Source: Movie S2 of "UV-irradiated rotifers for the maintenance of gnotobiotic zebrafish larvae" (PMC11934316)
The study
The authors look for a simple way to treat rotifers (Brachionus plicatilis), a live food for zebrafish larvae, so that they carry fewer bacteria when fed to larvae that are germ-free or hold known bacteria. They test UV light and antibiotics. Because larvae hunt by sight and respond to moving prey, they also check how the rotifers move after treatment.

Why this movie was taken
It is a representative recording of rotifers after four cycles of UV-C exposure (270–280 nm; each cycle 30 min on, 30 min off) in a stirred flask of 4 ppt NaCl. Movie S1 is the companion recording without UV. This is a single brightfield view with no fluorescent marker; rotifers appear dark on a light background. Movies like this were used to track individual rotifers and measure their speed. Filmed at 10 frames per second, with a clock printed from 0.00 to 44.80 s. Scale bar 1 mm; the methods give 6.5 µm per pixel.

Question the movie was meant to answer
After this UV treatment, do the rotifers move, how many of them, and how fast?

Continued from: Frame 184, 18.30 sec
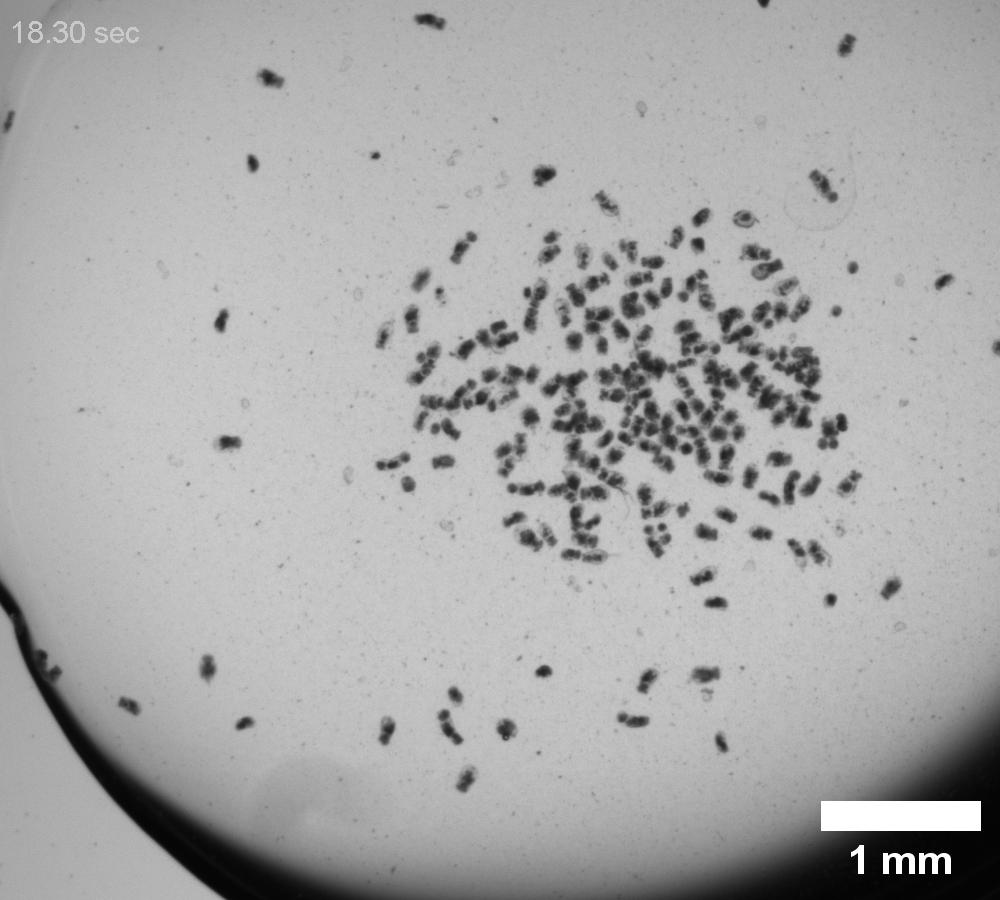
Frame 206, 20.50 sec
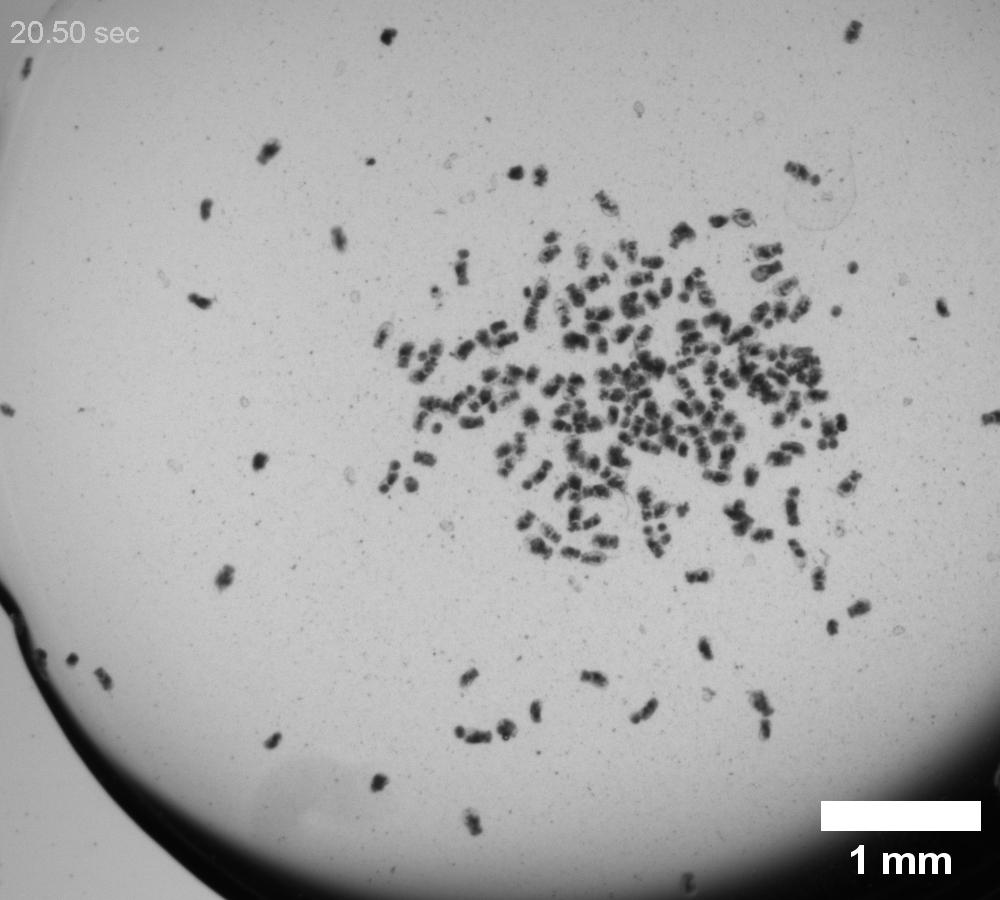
Contacts between the rotifers are proving brief, because coronal thrust carries them apart again. The swimmer that had overlapped a stationary animal above the crowd slides across it and comes clear in a little under two seconds, so that stop did not start a cluster. Other contacts form meanwhile: at the crowd's lower right, neighbours converge and overlap, and below the crowd one swimmer makes a U-turn and ends against another travelling toward it.

Swimming persists at earlier speeds. One rotifer leaves the crowd's left side in a curve at about 0.3 mm/s, and one far left holds roughly 0.25 mm/s. A compact, nearly halted body below the crowd lengthens and swims off at about 0.1 mm/s, again showing reversible posture or tilt.

An unburdened swimmer, head leading, moves at about 0.15 mm/s while a neighbour with an egg at its rear mainly pivots and creeps toward a fixed animal. That contrast fits egg drag, but foot attachment or weaker ciliary beating could also hold the carrier back. The two small round bodies stay fixed.

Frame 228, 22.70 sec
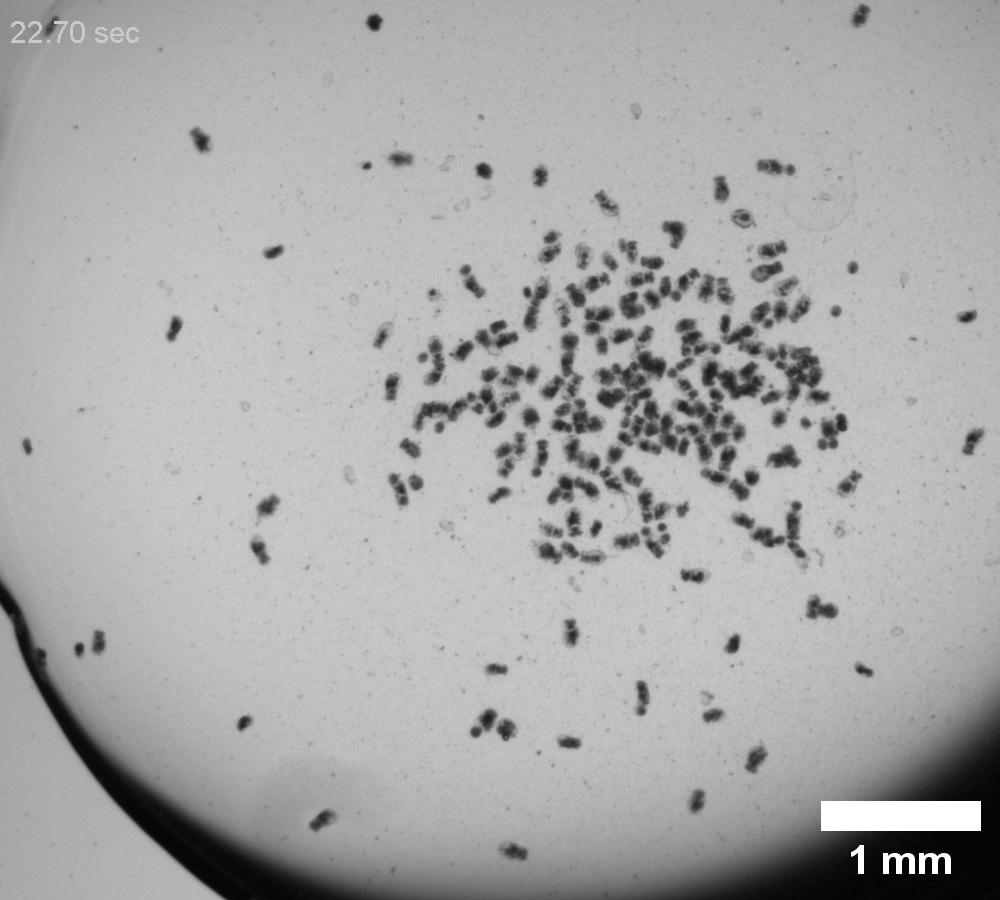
Coronal cilia keep driving some rotifers even while they look round. Above the crowd, a compact body leaves its unmoving partner at about 0.1 mm/s without lengthening, much farther than nearby debris drifts. A fully withdrawn corona should give little thrust, so tipping end-on better explains this case. Another compact body, beside the pale stationary animal, lengthens and swims away at similar speed.

Left of the crowd, a compact animal elongates and meets an oncoming swimmer. They overlap for roughly half a second and apparently pass, each near 0.25 mm/s, perhaps at different depths. The pair meeting below the crowd also separates, and a knot at the lower right releases one member toward the crowd, while two others come together nearby. Contacts thus keep turning over.

Egg carriers below still mainly pivot, one against a fixed neighbour. A free swimmer at upper left sustains about 0.3 mm/s through a turn, showing no obvious decline in motility so far.

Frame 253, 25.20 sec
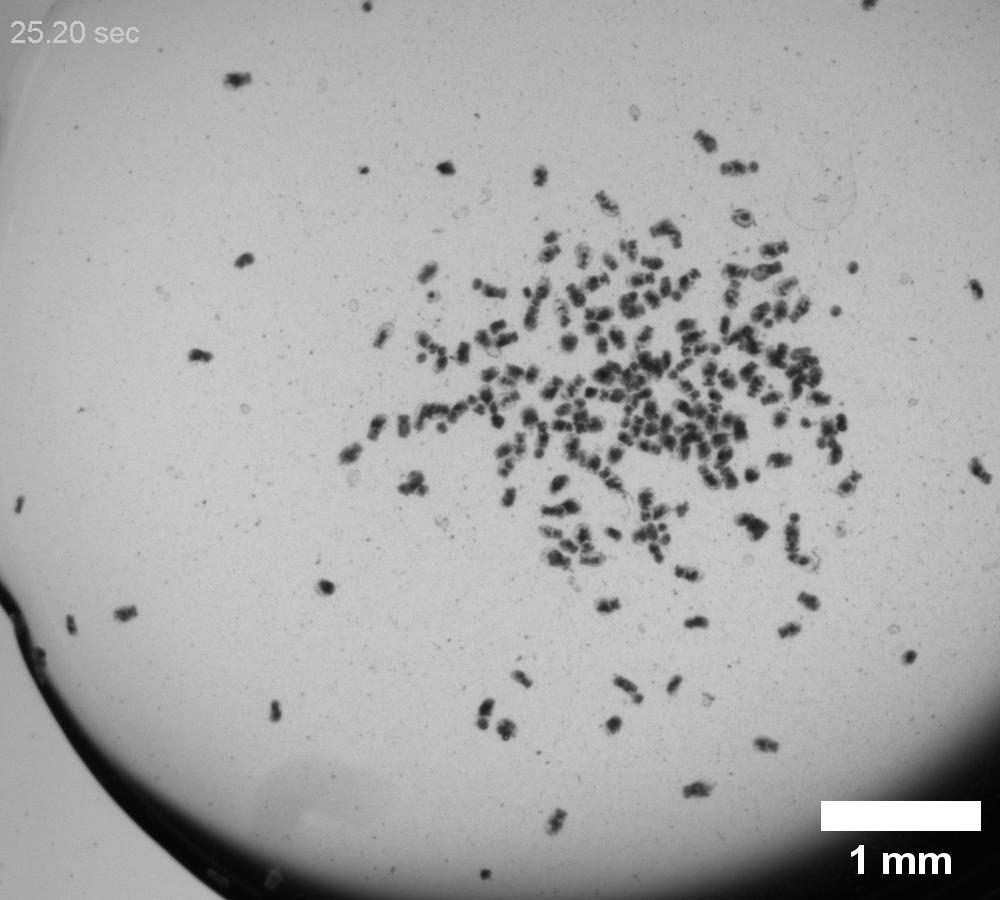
Swimming rotifers arrive at the crowd's left side as well as leaving it, so its edge is kept in turnover by traffic. One swims in from the lower left at about 0.25 mm/s. A slower one eases up against the tip of the row at about 0.05 mm/s, while a neighbour passes down the outside of the tip at 0.1 mm/s. Another arcs in from above at about 0.3 mm/s. Chance arrivals, surface-guided turning or attraction to light could each explain this.

Meetings still need not lead to attachment. Below the crowd two animals pass in opposite directions, and a touching pair at lower right separates, although two others nearby slide into overlap.

The compact swimmer above the crowd continues steadily at about 0.1 mm/s without lengthening, which strengthens the case for an end-on view with cilia beating. Egg carriers vary: one above the crowd advances at 0.1 mm/s with its egg trailing, while one below swings its front around a slowly shifting egg end. The pale individual and the two small round bodies remain fixed.

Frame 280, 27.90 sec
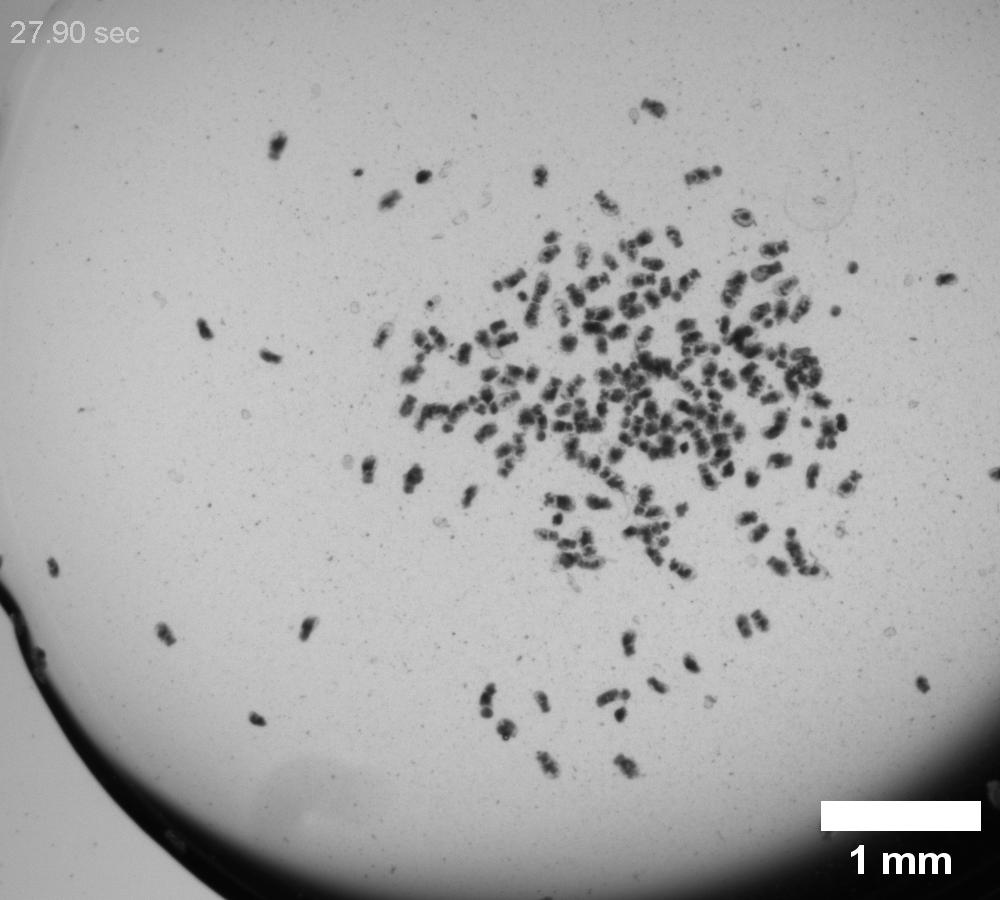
The crowd's edge is shaped by animals passing through, because coronal thrust keeps carrying rotifers along it and away again. At the left tip, the incoming swimmer travels up past the row's end at about 0.23 mm/s, while the neighbour heading down continues away at 0.1 mm/s; the slow animal that had eased against the tip stays there. Another rotifer curves away from the upper-left edge at about 0.3 mm/s.

Overlap again proves temporary. A dark mass below the crowd resolves into separate animals, and one swims off at about 0.23 mm/s and comes alongside a slower rotifer.

A compact body at lower left stays nearly still for about a second, then lengthens and departs at about 0.2 mm/s. Conversely, the compact swimmer above the crowd slows to 0.05 mm/s, so its thrust may be weakening or its tilt steepening. Below, an egg carrier swings its front around a slowly shifting egg, consistent with drag or foot anchoring. The pale individual and the two small round bodies remain fixed.

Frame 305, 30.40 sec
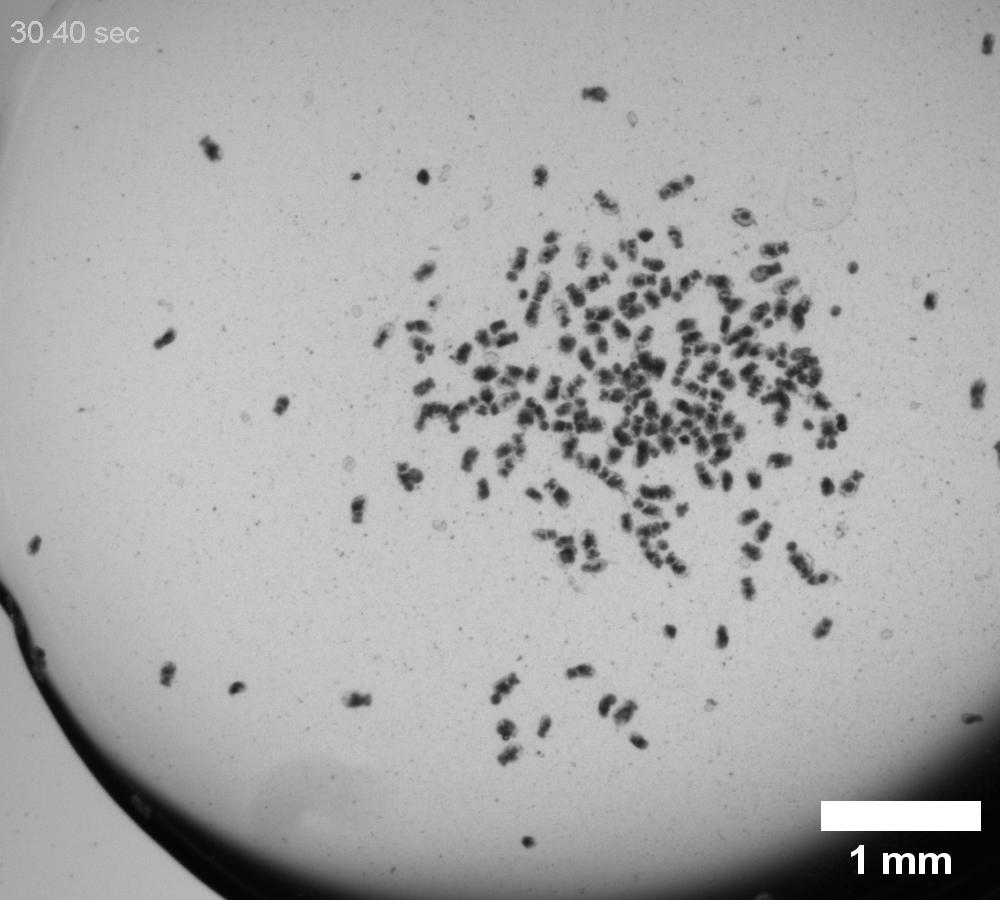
Curved swimming brings rotifers back to the crowd, which may help maintain it. The animal that seemed to leave the upper-left edge brushes past the compact body above, makes a U-turn and heads back at about 0.32 mm/s. Surface-guided helical swimming or attraction to light could explain its return.

That compact body, probably the one I saw slowing, is now essentially stationary. Its cilia may have stopped pulling, or it may have tipped fully end-on so that thrust no longer moves it sideways; the brief contact does not dislodge it.

A touching pair below the crowd splits: one member moves crowdward at 0.1 mm/s, while the other turns outward and back at nearly 0.25 mm/s. A dark, compact body beside an egg carrier lengthens and leaves, while a nearby swimmer shortens and almost halts. Two animals at the crowd's lower edge overlap for over a second, then slide apart. Others enter from outside the view, so this field does not hold a fixed population to count.

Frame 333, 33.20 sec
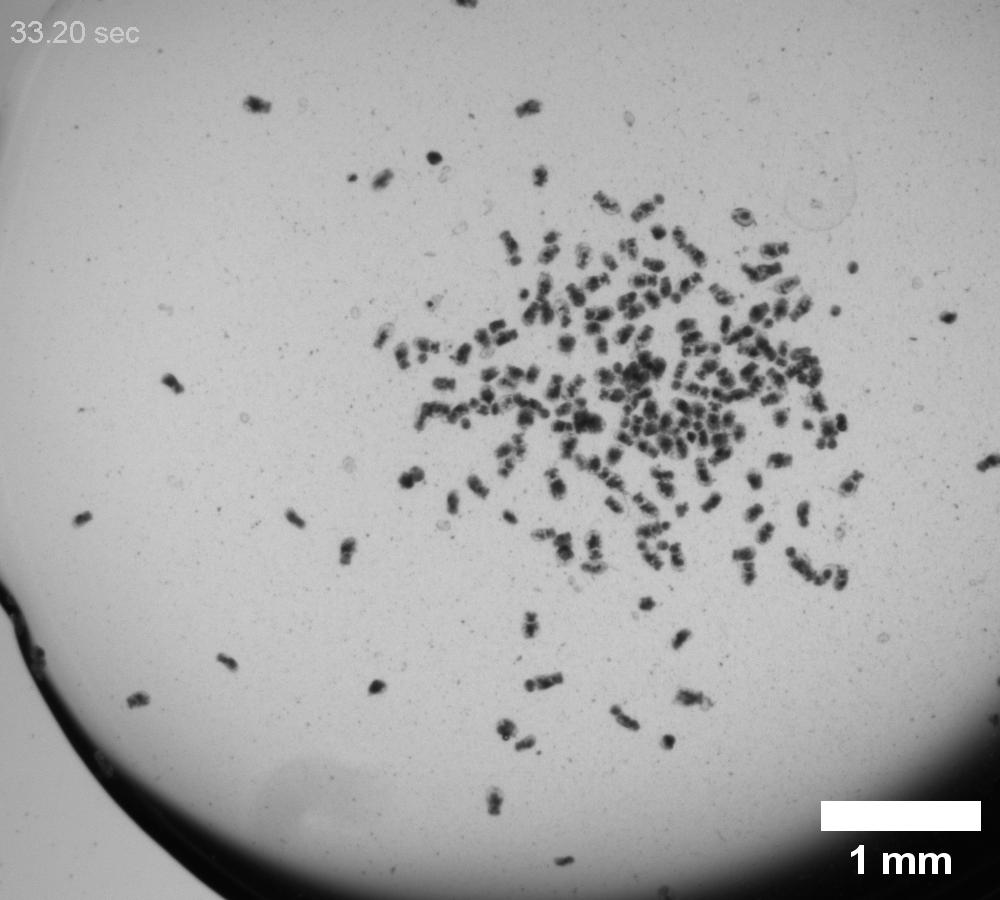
Coronal thrust still brings rotifers to the crowd and carries them off, but this time two arrivals stay. At the lower right, one swims in at about 0.2 mm/s and stops against a short row, while another comes to rest against a neighbour nearby. Both remain for over a second, perhaps held by the foot or simply blocked. A pair below the crowd's left side instead overlaps for about 1.5 s, then parts.

The compact body above the crowd advances again, at about 0.05 mm/s without lengthening, so its cilia had probably not stopped. The returning swimmer I described does not join the crowd: it probably curves round outside and approaches this body again at about 0.33 mm/s, favouring circular swimming over attraction.

At lower left, one compact body makes a U-turn and lengthens as another swimmer shortens and nearly halts. Below the crowd, an egg carrier pivots while its former neighbour leaves at 0.15 mm/s, consistent with egg drag. Motility shows no clear decline.

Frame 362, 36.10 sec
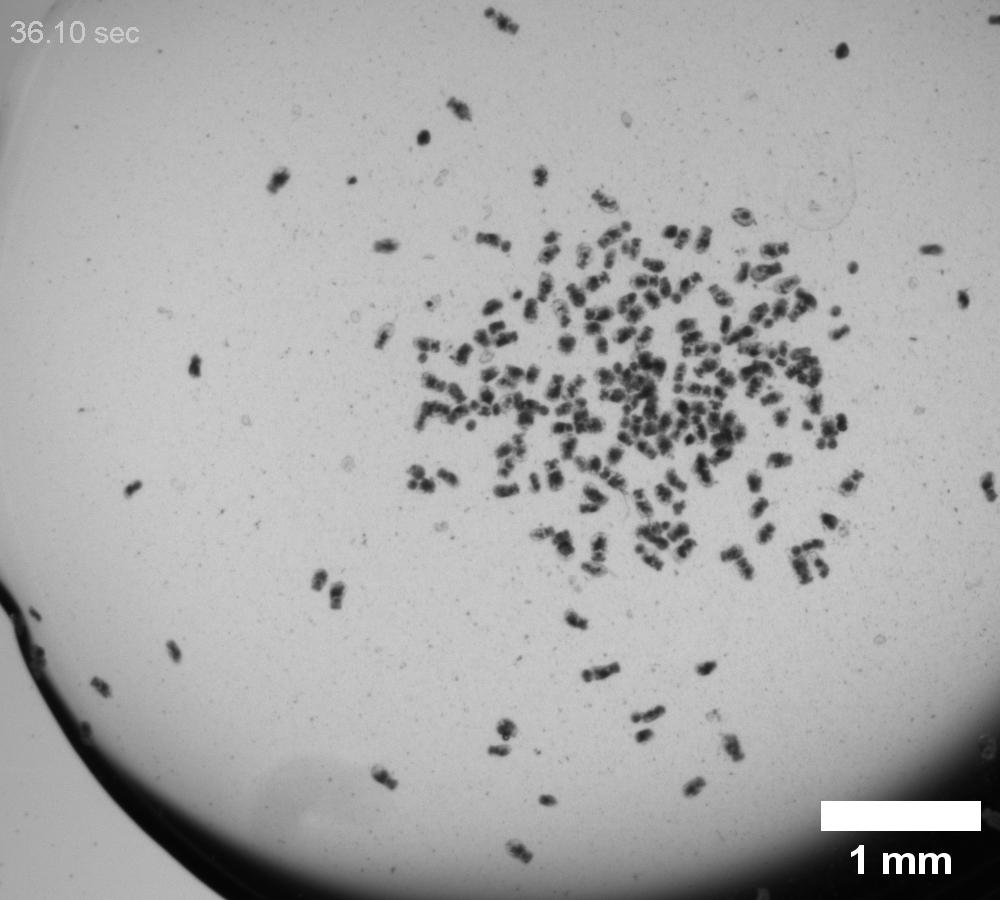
Sustained coronal thrust is now tracing loops. The swimmer I suspected of circling passes below the slow compact body above the crowd, then completes another half-turn back toward the left at about 0.28 mm/s. The upper-left animal arcs in the same sense at about 0.2 mm/s. Helical swimming flattened against a surface probably explains both, rather than attraction to the crowd or UV damage.

Below the crowd, an apparent egg carrier advances almost straight at 0.12 mm/s with its egg trailing, while another mainly pivots. Egg drag therefore does not prevent progress; foot anchoring may account for the pivoting.

Two compact bodies below the crowd lengthen and swim off at about 0.2 mm/s, one of them to the crowd's edge. A newcomer at the upper right instead shortens and nearly stops. In the short row at the lower right, the recent arrival swings round the end and comes to lie across the other side, while one member turns free of the row. Its halt was therefore a pause with the cilia still able to pull, not lasting attachment. The pale individual and the two small round bodies remain fixed.

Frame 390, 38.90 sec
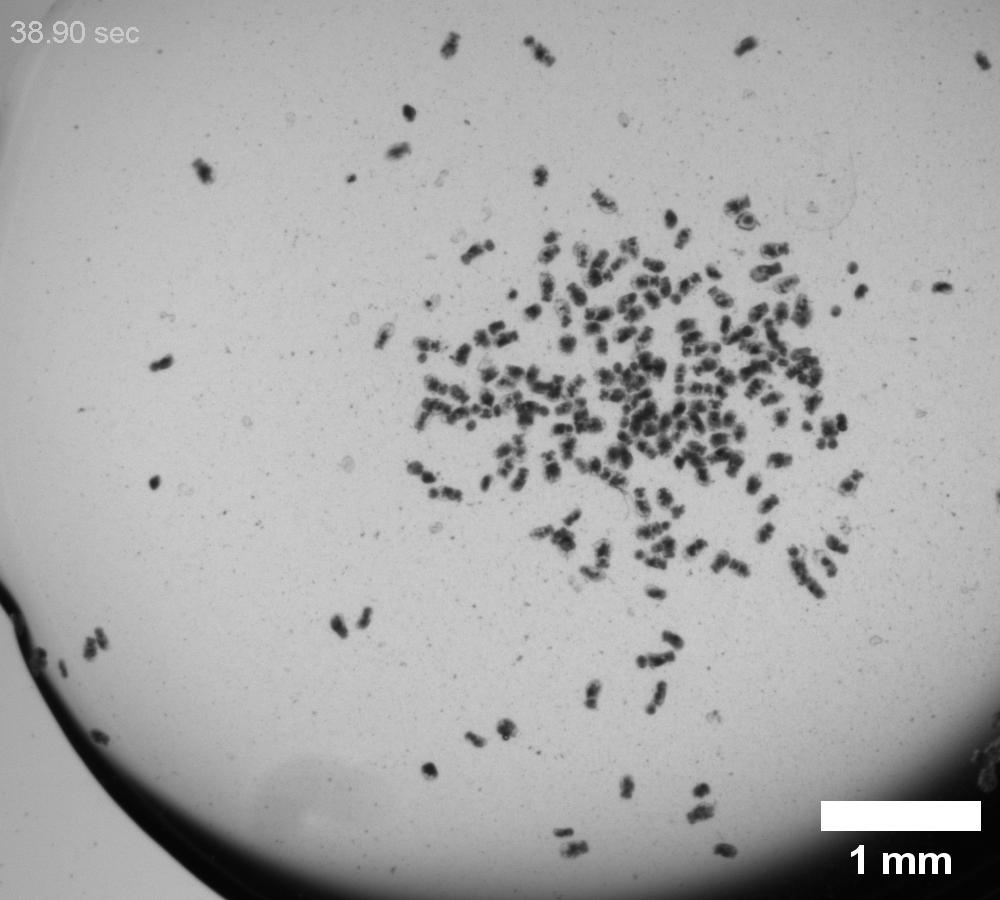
Coronal thrust is still sending rotifers round in repeated turns, without driving them into the crowd. The swimmer I described as looping makes another U-turn in the same sense at about 0.29 mm/s, heading back toward the slow compact body, while a far-left animal about 1.5 mm away bends the opposite way at 0.1 mm/s. Animals on the same side of the crowd thus turn independently, as surface-flattened helical swimming would allow; one shared eddy would not produce both.

The newcomer that had nearly stopped at upper right lengthens and accelerates from about 0.12 to 0.3 mm/s; a swimmer at lower left instead shortens and halts. Body tilt or corona retraction could explain both.

Below the crowd, one swimmer rounds a slower neighbour, but another two meet and remain in contact for nearly 2 s. The straight-swimming egg carrier holds 0.13 mm/s, while a second mainly pivots. A rotifer passes between the two small round bodies without displacing them, so they may be stuck down or at another depth.

